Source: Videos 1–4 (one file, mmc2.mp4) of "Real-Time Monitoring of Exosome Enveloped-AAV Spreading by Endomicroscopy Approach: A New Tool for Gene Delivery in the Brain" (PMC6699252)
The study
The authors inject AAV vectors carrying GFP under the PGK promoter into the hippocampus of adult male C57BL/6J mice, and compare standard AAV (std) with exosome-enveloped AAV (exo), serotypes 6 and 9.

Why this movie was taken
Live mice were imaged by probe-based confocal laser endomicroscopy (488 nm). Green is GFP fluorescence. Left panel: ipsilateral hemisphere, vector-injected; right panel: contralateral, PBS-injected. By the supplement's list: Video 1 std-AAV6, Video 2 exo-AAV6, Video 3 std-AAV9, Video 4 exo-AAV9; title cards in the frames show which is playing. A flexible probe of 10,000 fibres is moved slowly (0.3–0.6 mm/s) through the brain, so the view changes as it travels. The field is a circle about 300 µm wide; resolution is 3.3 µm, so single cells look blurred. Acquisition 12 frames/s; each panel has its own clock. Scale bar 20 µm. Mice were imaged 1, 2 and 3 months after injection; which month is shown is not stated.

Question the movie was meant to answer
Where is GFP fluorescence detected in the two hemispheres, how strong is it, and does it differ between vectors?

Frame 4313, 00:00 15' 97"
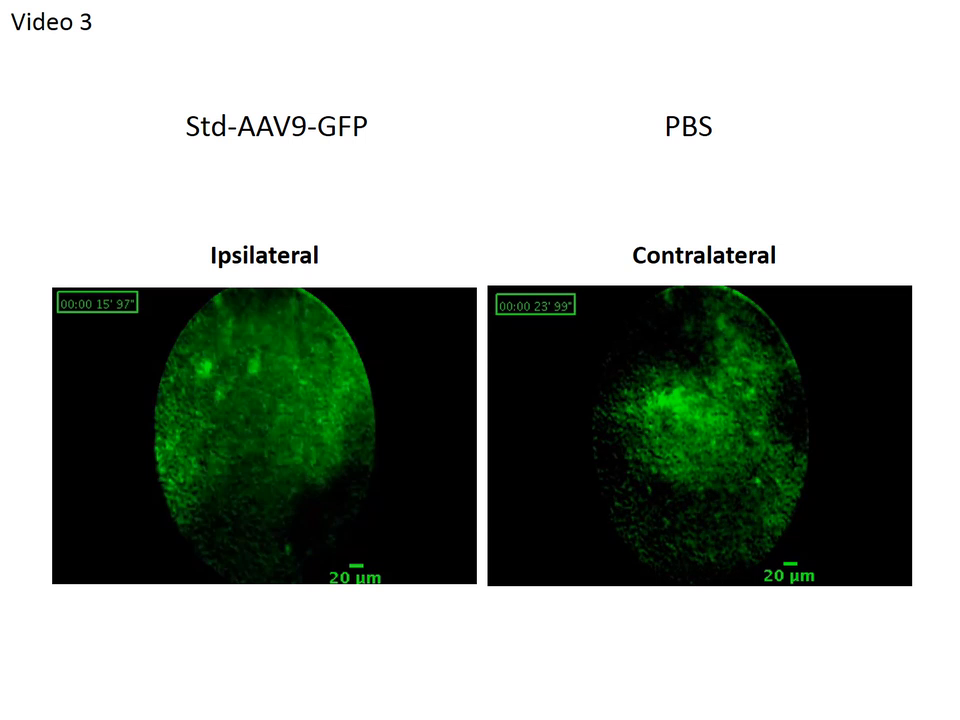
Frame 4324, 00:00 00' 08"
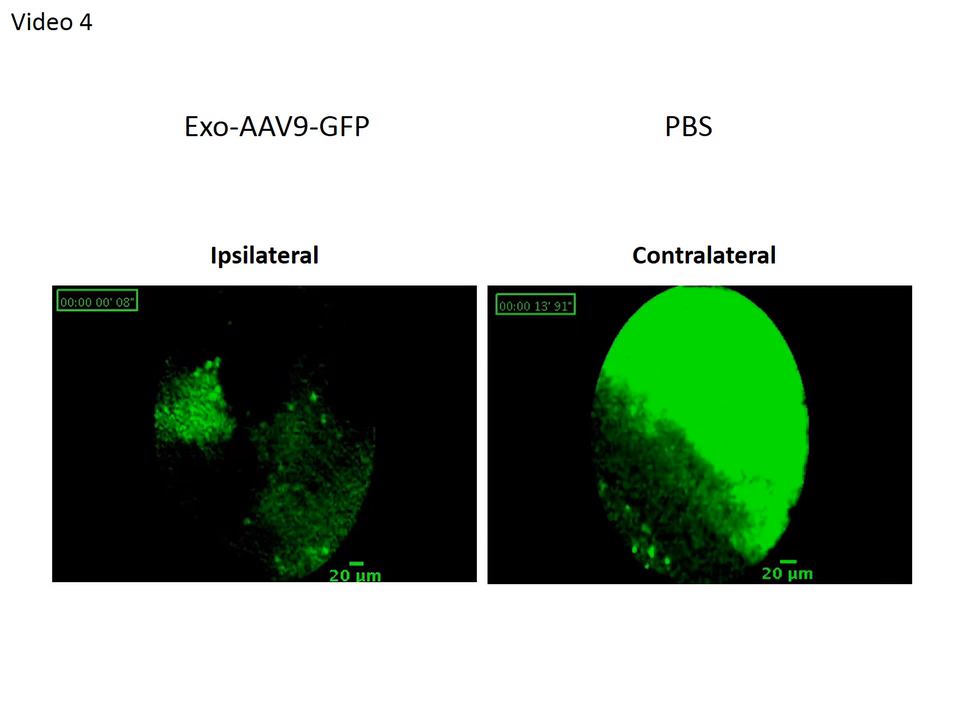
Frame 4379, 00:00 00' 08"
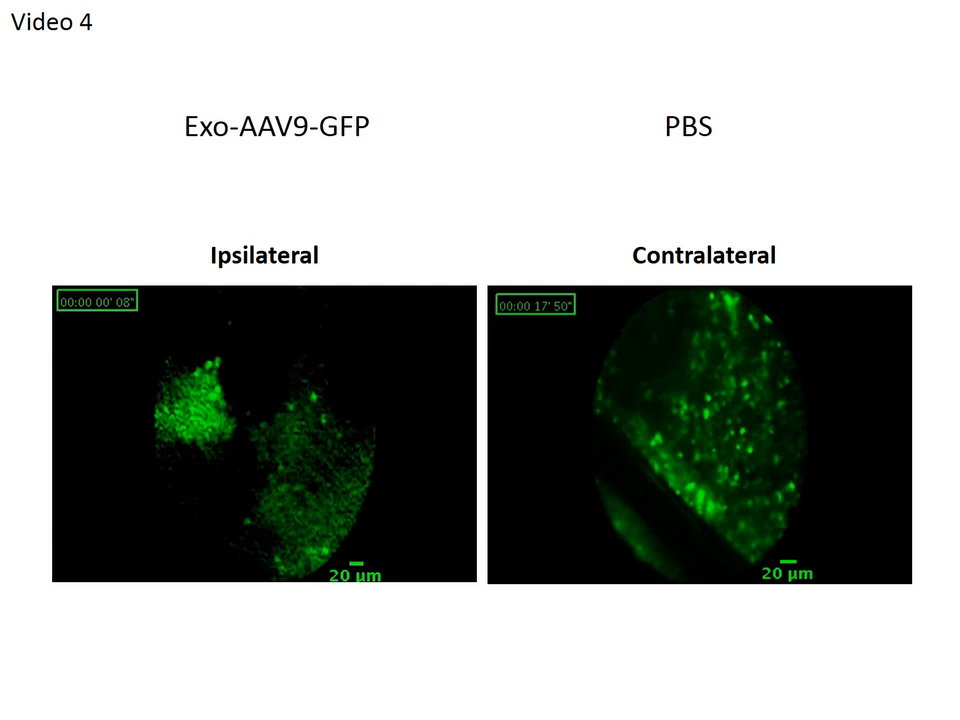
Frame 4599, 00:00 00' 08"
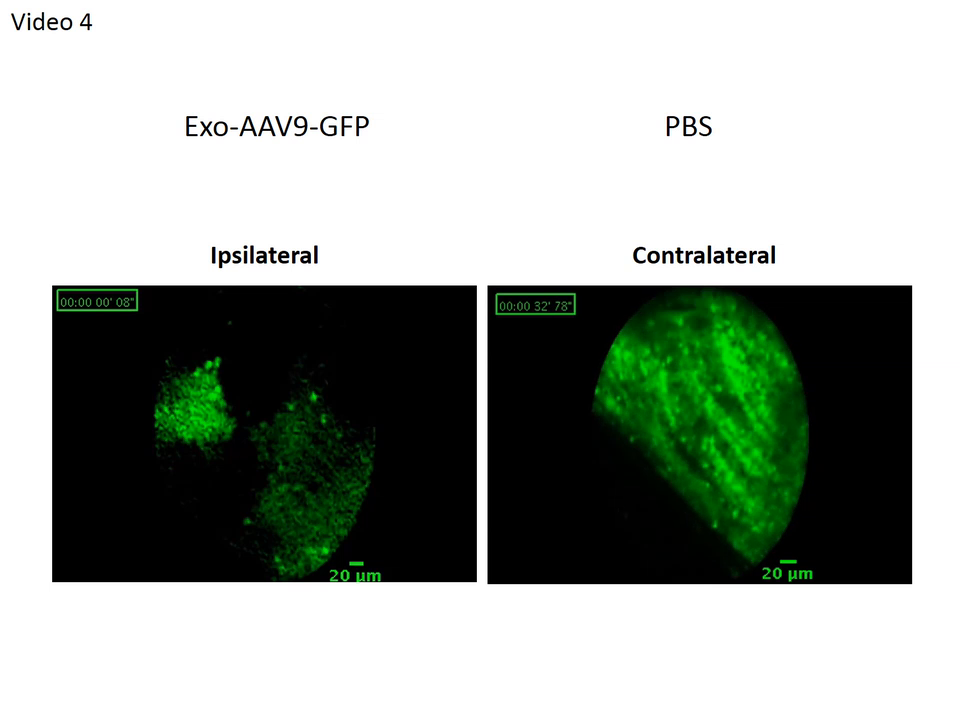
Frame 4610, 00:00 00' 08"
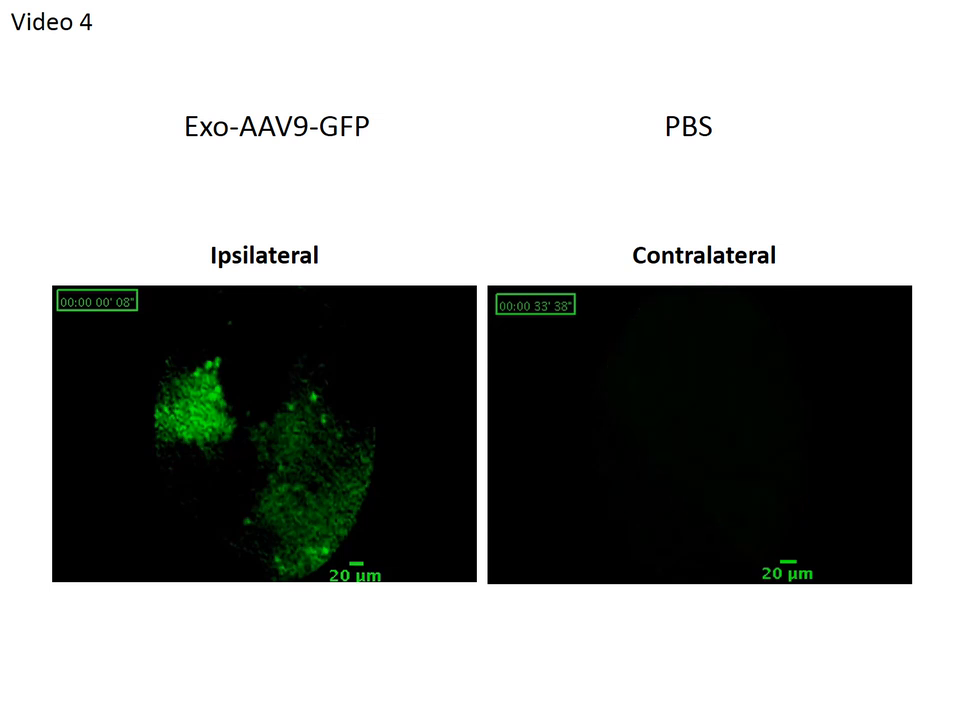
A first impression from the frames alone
Parallel fluorescent streaks run roughly along a straight edge in tissue that received no vector. Seen: merged signal at 15.7 s is swirled or mottled, then at about 25 s and 32 s it forms parallel streaks roughly aligned with the straight boundary; separate spots appear between these views at 17.5 s. Known: commissural neurons send axon bundles to the opposite hippocampus, and fibre tracts such as the alveus and fimbria run along hippocampal surfaces. Inference: the streaks could be GFP-filled axon bundles, which would mean protein or vector crossed the midline. An obstruction at the probe could instead comb or smear sliding tissue parallel to its own edge, and the parallel alignment suits both.

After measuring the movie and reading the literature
Green streaks beside a probe-fixed shadow edge
In the uninjected half of one mouse brain, green streaks do appear beside a straight edge, but the edge and the dark line next to it stay fixed in the camera's view and so belong to the probe, and what forms the remaining streaks cannot be told from this recording.

What cannot be tested comes first: no stain accompanies this recording, one frame per 0.6 s was available, and the probe tip was not imaged. The cause of the streaks therefore stays open, and everything below concerns one recording.

On the PBS side of the exo-AAV9 mouse, bright tissue is cut off by a straight diagonal edge. In 8 sampled frames, at 24-27 s and 32-33 s, the brightness forms parallel streaks. They are real image structure: 8 of 8 exceed the 99th percentile of random texture and lie within 16 degrees of the edge. Between these views separate spots have no preferred direction, and earlier mottled frames are banded at another angle.

The edge is not anatomy. It lies 60 um from the field centre in 29 of 32 frames, and a parallel dark line stays near 25 um in 32 of 32, while the tissue view changes. A brain surface would shift. By eye, Figure 6L, ipsilateral and day 61, has the same edge as Figure 6K, contralateral and day 31, which closely resembles this recording. A fault or obstruction on the probe is the simple reading; its nature is inferred.

Fixed shading contributes to the streaks. After removing a pattern measured in other frames, orientation falls in all 8, yet 7 of 8 remain above chance at the edge angle. Away from the edge only 3 of 8 do. So the stripe next to the edge is optical, and something else, strongest near the edge, makes part of the rest.

Smear along travel is unlikely but not excluded: in 4 of 4 well matched pairs the coarse shift is not along the streaks, though shifts along a streak are hard to detect. Fine spots stayed put in 6 of 6 pairs even where bands moved, so some spots may be probe pattern.

Tissue deformed or layered at the obstructed probe, with residual shading, is my choice at about 55%. Genuine oriented tissue is about 30%, GFP-filled axons being 15-20%. No single fibre is traced and orientation strengthens at coarser scale. Elongated GFP structures in Figure 5B (bilateral injection) show that axons are not the only candidate.

GFP on this side is the paper's own main result, with contralateral GFP-positive cells in sections. Commissural axons are long known, and AAV9 can enter through axon terminals, though another study saw no AAV9 transport. The useful remainder is methodological: a blocked sector could lower brightness averaged over all fibres (inference). Contralateral sections with axon markers, or the probe viewed in uniform dye, would settle it.

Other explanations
(a) Genuine oriented tissue (axon bundles of alveus, commissure or callosum, layered neuropil, or vessels): about 30% in all, GFP-filled axons about 20%. For: 7 of 8 frames survive shading removal; streaks remain when the coarse view barely shifts (4483-4492, 2-6 um, r 0.80); commissural axons are abundant. Against: no single continuous fibre was traced; orientation grows with scale in 7 of 8 frames up to the 5 px scale and is only 0.15-0.27 at 0.8 px; away from the edge only 3 of 8 pass; agreement with a probe-fixed edge would be chance. Fig 5B (bilateral injection) shows elongated GFP structures after exo-AAV9, some vessel-like, so even real streaks need not be axons.
(b) Smear along travel: about 5-10%. Against: in 4 of 4 well matched pairs (4483-4519, r 0.52-0.80) coarse shifts point at about 90-153 deg, not along the 34-53 deg streaks; frames 4393-4402 move about 6 um without streaks. Weakness: shift along a streak is hard to see (aperture effect), and motion between samples is unseen.
(c) Fixed shading only: about 10%. For: streak frames correlate 0.26-0.43 with the fixed pattern, and fine spots stay at zero shift in 6 of 6 pairs (within about 1 um) even where bands move by 6-20 um, so some 'spots' may be probe pattern. Against: streaks absent in other frames with the same probe.

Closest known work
PMC6699252 (source, opened): nearest; same data, reports contralateral GFP and GFP+ cells, not the streaks or the probe edge.
PMC6716454 (opened at passages): histology of commissural hippocampal projections from mossy cells, CA3 and some interneurons; explains how labelled axons could be there; no endomicroscopy.
PMC4617378 (opened at passages): AAV9 in mouse hippocampus retrogradely labels neurons in entorhinal cortex and amygdala; no exosomes, no live imaging.
PMC3785459 (opened at passages): AAV serotypes in mouse brain; in those samples transport signs only for AAV5, none for AAV9, a result against easy transport.
PMC6043805, PMC12671177 (abstract openings only): motion, obscuring material or scan distortion in endomicroscopy.
Left as new: at most the note that this recording has a probe-fixed blocked sector; labelled commissural axons would be expected biology.

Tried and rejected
First per-frame boundary fits were unstable; replaced by a fixed-normal profile. First crop cut the panel top. The first flat field gave 0.29-0.49 but was built partly from neighbouring frames; the held-out one gives lower values (0.19-0.45) and replaces it. A check crashed after the flat-field correlation and was rerun as 39. Spot tracking is unreliable or fixed to the probe, so the earlier argument that round spots exclude smear is dropped. The edge test in other panels was not specific. Figure files could not be read for pixel comparison, so Fig 6 matches are by eye.

